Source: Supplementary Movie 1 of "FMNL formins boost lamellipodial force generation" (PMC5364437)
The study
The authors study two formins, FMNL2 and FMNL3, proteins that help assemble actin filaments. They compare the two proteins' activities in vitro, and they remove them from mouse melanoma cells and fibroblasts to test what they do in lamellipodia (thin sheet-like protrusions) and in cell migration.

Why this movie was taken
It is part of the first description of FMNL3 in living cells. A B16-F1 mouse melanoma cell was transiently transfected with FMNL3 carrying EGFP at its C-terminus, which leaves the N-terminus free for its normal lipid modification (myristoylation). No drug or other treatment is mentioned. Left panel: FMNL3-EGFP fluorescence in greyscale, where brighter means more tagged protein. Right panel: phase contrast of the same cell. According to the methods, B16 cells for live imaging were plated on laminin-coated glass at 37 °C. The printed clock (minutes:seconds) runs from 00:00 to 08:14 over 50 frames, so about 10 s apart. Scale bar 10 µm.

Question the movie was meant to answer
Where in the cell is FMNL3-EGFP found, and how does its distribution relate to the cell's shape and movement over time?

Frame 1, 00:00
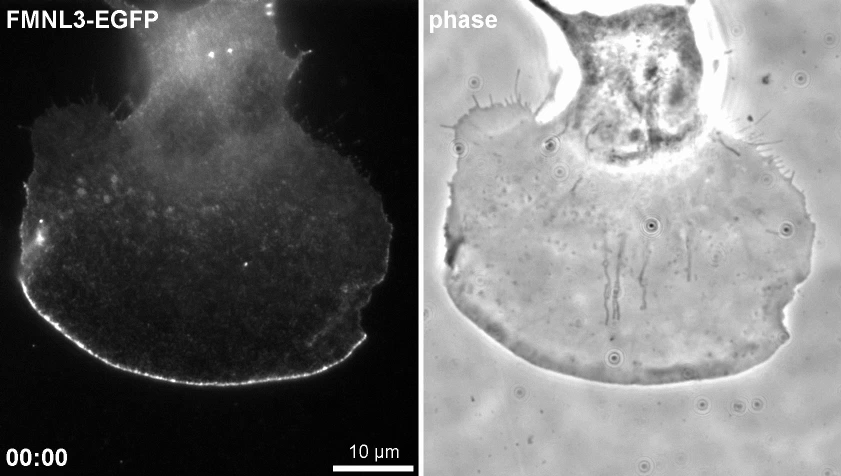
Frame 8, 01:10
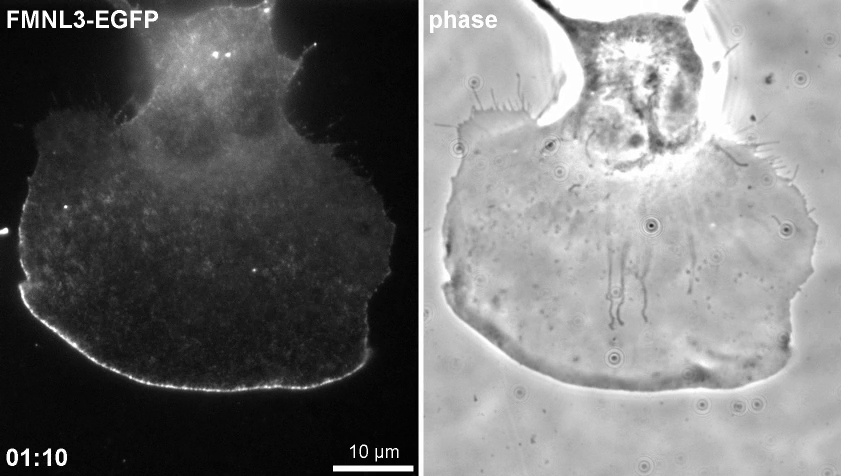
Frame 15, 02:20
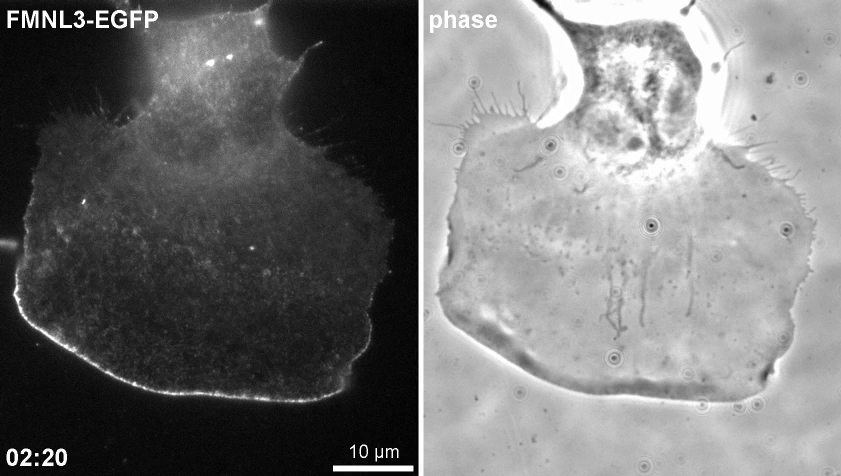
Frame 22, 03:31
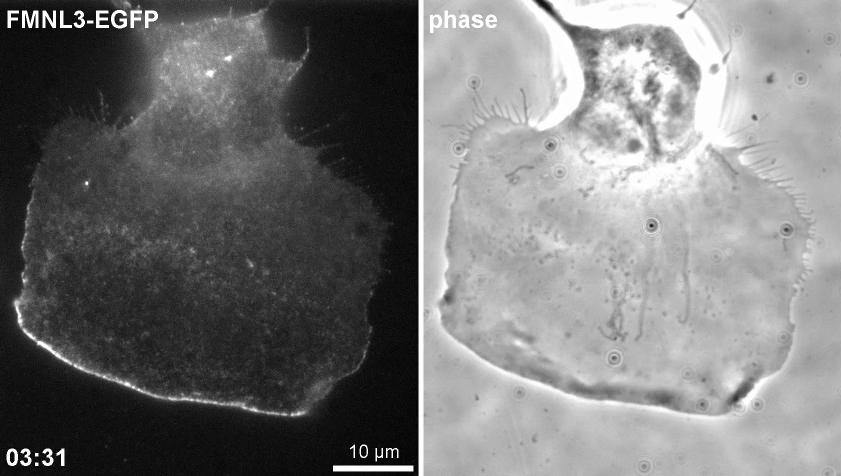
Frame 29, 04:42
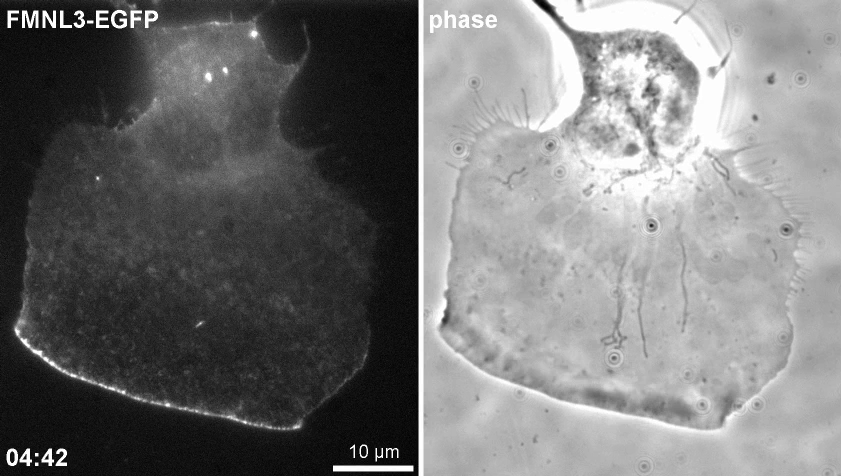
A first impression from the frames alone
A neighbour's FMNL3-rich tip comes within about 1-2 µm of the flank as the flank loses its FMNL3 rim from that level rearward. Frames: a bright, narrow FMNL3-positive structure is at the flank by about 00:50-01:10 and comes within roughly 1-2 µm of it. At 01:20 the flank bulge has a continuous thin FMNL3 rim. By 01:50 the rim has a small kink level with the neighbour's tip and is faint beads rearward of it, but continuous frontward of it. At about 02:20-02:40 the neighbour's structure blurs, and by about 03:00 it is almost gone from view. Established: many cells collapse protrusions after contact (contact inhibition of locomotion). Inference: a near-contact, perhaps through thin processes out of focus, may switch off the local FMNL3 zone and make both edges withdraw. My notes blamed internal signalling and did not consider the neighbour. One event, with no contact resolved, could be coincidence.

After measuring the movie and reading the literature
Flank retraction sweeps past a neighbour's waving finger
In this one cell, a bright finger that is probably a neighbouring cell's filopodium came within about 1 µm of the side as the side lost its FMNL3 rim, but the loss swept forward past the finger and also occurred on the opposite side with no neighbour in view, so whether the finger caused it cannot be told from this movie.

The first reader saw a neighbour's FMNL3-rich tip approach the flank and suggested that it switched off the flank's FMNL3 zone. The test that matters, many approaches compared with no-approach controls, cannot be run: this is one cell, and the neighbour's body is out of view. Cause is therefore untested.

What is seen: a bright rod at the left border comes to 0.62 µm from the flank at frame 10, and about 0.4 µm at frame 15 though blurred, leaving a dark gap. Figure 1a shows the same cell in a wider field, where the rod is one of several bright processes. It swings, smears and returns, and is detected in 29 of 50 frames. It is most likely a raised filopodium, like those FMNL3 induces in Supplementary Fig. 5. Its fading by 03:00 is no evidence that a second cell edge withdrew.

The rim loss is a travelling front. Retraction steps begin at y=200-210 in frame 10 and pass y=220-230 (frame 11), 240 (12), 260 (16) and 290 (19), about 10 µm in 90 s. The tip is near y=228, so 'from that level rearward' is a snapshot as the front goes by. The deepest rim loss lies 1.5-2.8 µm behind the tip. The right flank loses its rim between frames 4 and 11 with no neighbour visible within about 20 µm. A left-flank fold in frames 1-4 was already moving 4-6 µm forward of the rod's level.

Three measurements speak the other way. As the tip arrives at frame 8, the advancing edge steps back 0.26-0.37 µm exactly at its level. The largest step of the event, 0.74 µm at frame 11, is also at the tip level. The next retraction begins at frames 23-25 near y 250-270, when the rod is at the border at y 262-271, about 2.3 µm away. So in 2 of 3 left-flank travelling retractions the rod was near the start. A late rim loss also follows its return, though not at its level. With the rod present in over half the frames, chance closeness is plausible but unproven.

I favour ordinary travelling retraction, with FMNL3 leaving edge that stops protruding (about 72%), over a trigger by the filopodium (about 20%). Travelling edge waves are known, as is collapse at sites of contact. What remains new is one cell's FMNL3 rim fading as such a front passes.

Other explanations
1. The filopodium triggers local retraction that then spreads (contact inhibition or repulsion); about 20%. For: frame 8 step and frame 11 largest step at tip level; closest clear approach (0.62 µm) at frame 10 as the collapse starts; second retraction starts near the rod at frames 23-25. Against: deepest rim loss lies behind the tip; no contact resolved; right flank loses its rim with no visible neighbour; the late loss is not level with the rod.

2. Shared mechanics, such as flow that sways the rod and disturbs the edge; about 5%. For: the rod swings. Against: the edge change is a directed sweep, not jitter.

3. Display, focus, drift or bleaching artefact; about 3%. For: rescaled display, blur near the front in frames 16-19. Against: the edge itself moves in, phase shows it too, and speck drift over frames 7-14 is under 0.7 px.

On identity: the rod could be debris or a fluorescent fibre (about 15%). For: bright along its whole length and swinging. Against: Fig. 1a shows several such processes converging, and it is a thin line in phase. This would remove the neighbour reading.

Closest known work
Nearest known: PMC3914813 (opened, keyword passages). It reviews lateral waves and bulges travelling along cell edges. Same: a protrusion or retraction pattern moving along the edge. Different: other cells, no FMNL3. What is left as new is only that the FMNL3 rim falls as such a front passes, in one cell.

PMC4761371 (opened, keyword passages): contact inhibition of locomotion, with protrusions collapsing at the contact site. Same mechanism as the first reader proposed; here no contact is resolved.

PMC5364437 (source, opened by keyword): FMNL3 at protruding tips and FMNL3-driven filopodia; does not treat this event.

Abstracts only, not opened: PMC7862658 (filopodia-based contact stimulation in myotubes), PMC5868805 (FMNL2 in epithelial contacts), PMC10046779 (FMNL2 at filopodia tips).

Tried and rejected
- First edge finder merged rod and cell; replaced by a gradient path with the rod masked. In frames 43-50 that path locks onto the rod at upper levels, so a separate inside-out measure was used.
- Phase background registration gave inconsistent shifts; the fluorescent speck was used instead.
- My first draft used the frames 24-32 retraction as an event without a nearby rod. Rechecking showed the rod at the border in frames 23-24, near its start, so that control was withdrawn and counted against me.
- Automatic kink values after frame 25 jump between levels; step profiles were used.
- No significance test was attempted: three events in one cell are too few.
- Movies 4 and 6 cannot test the claim.

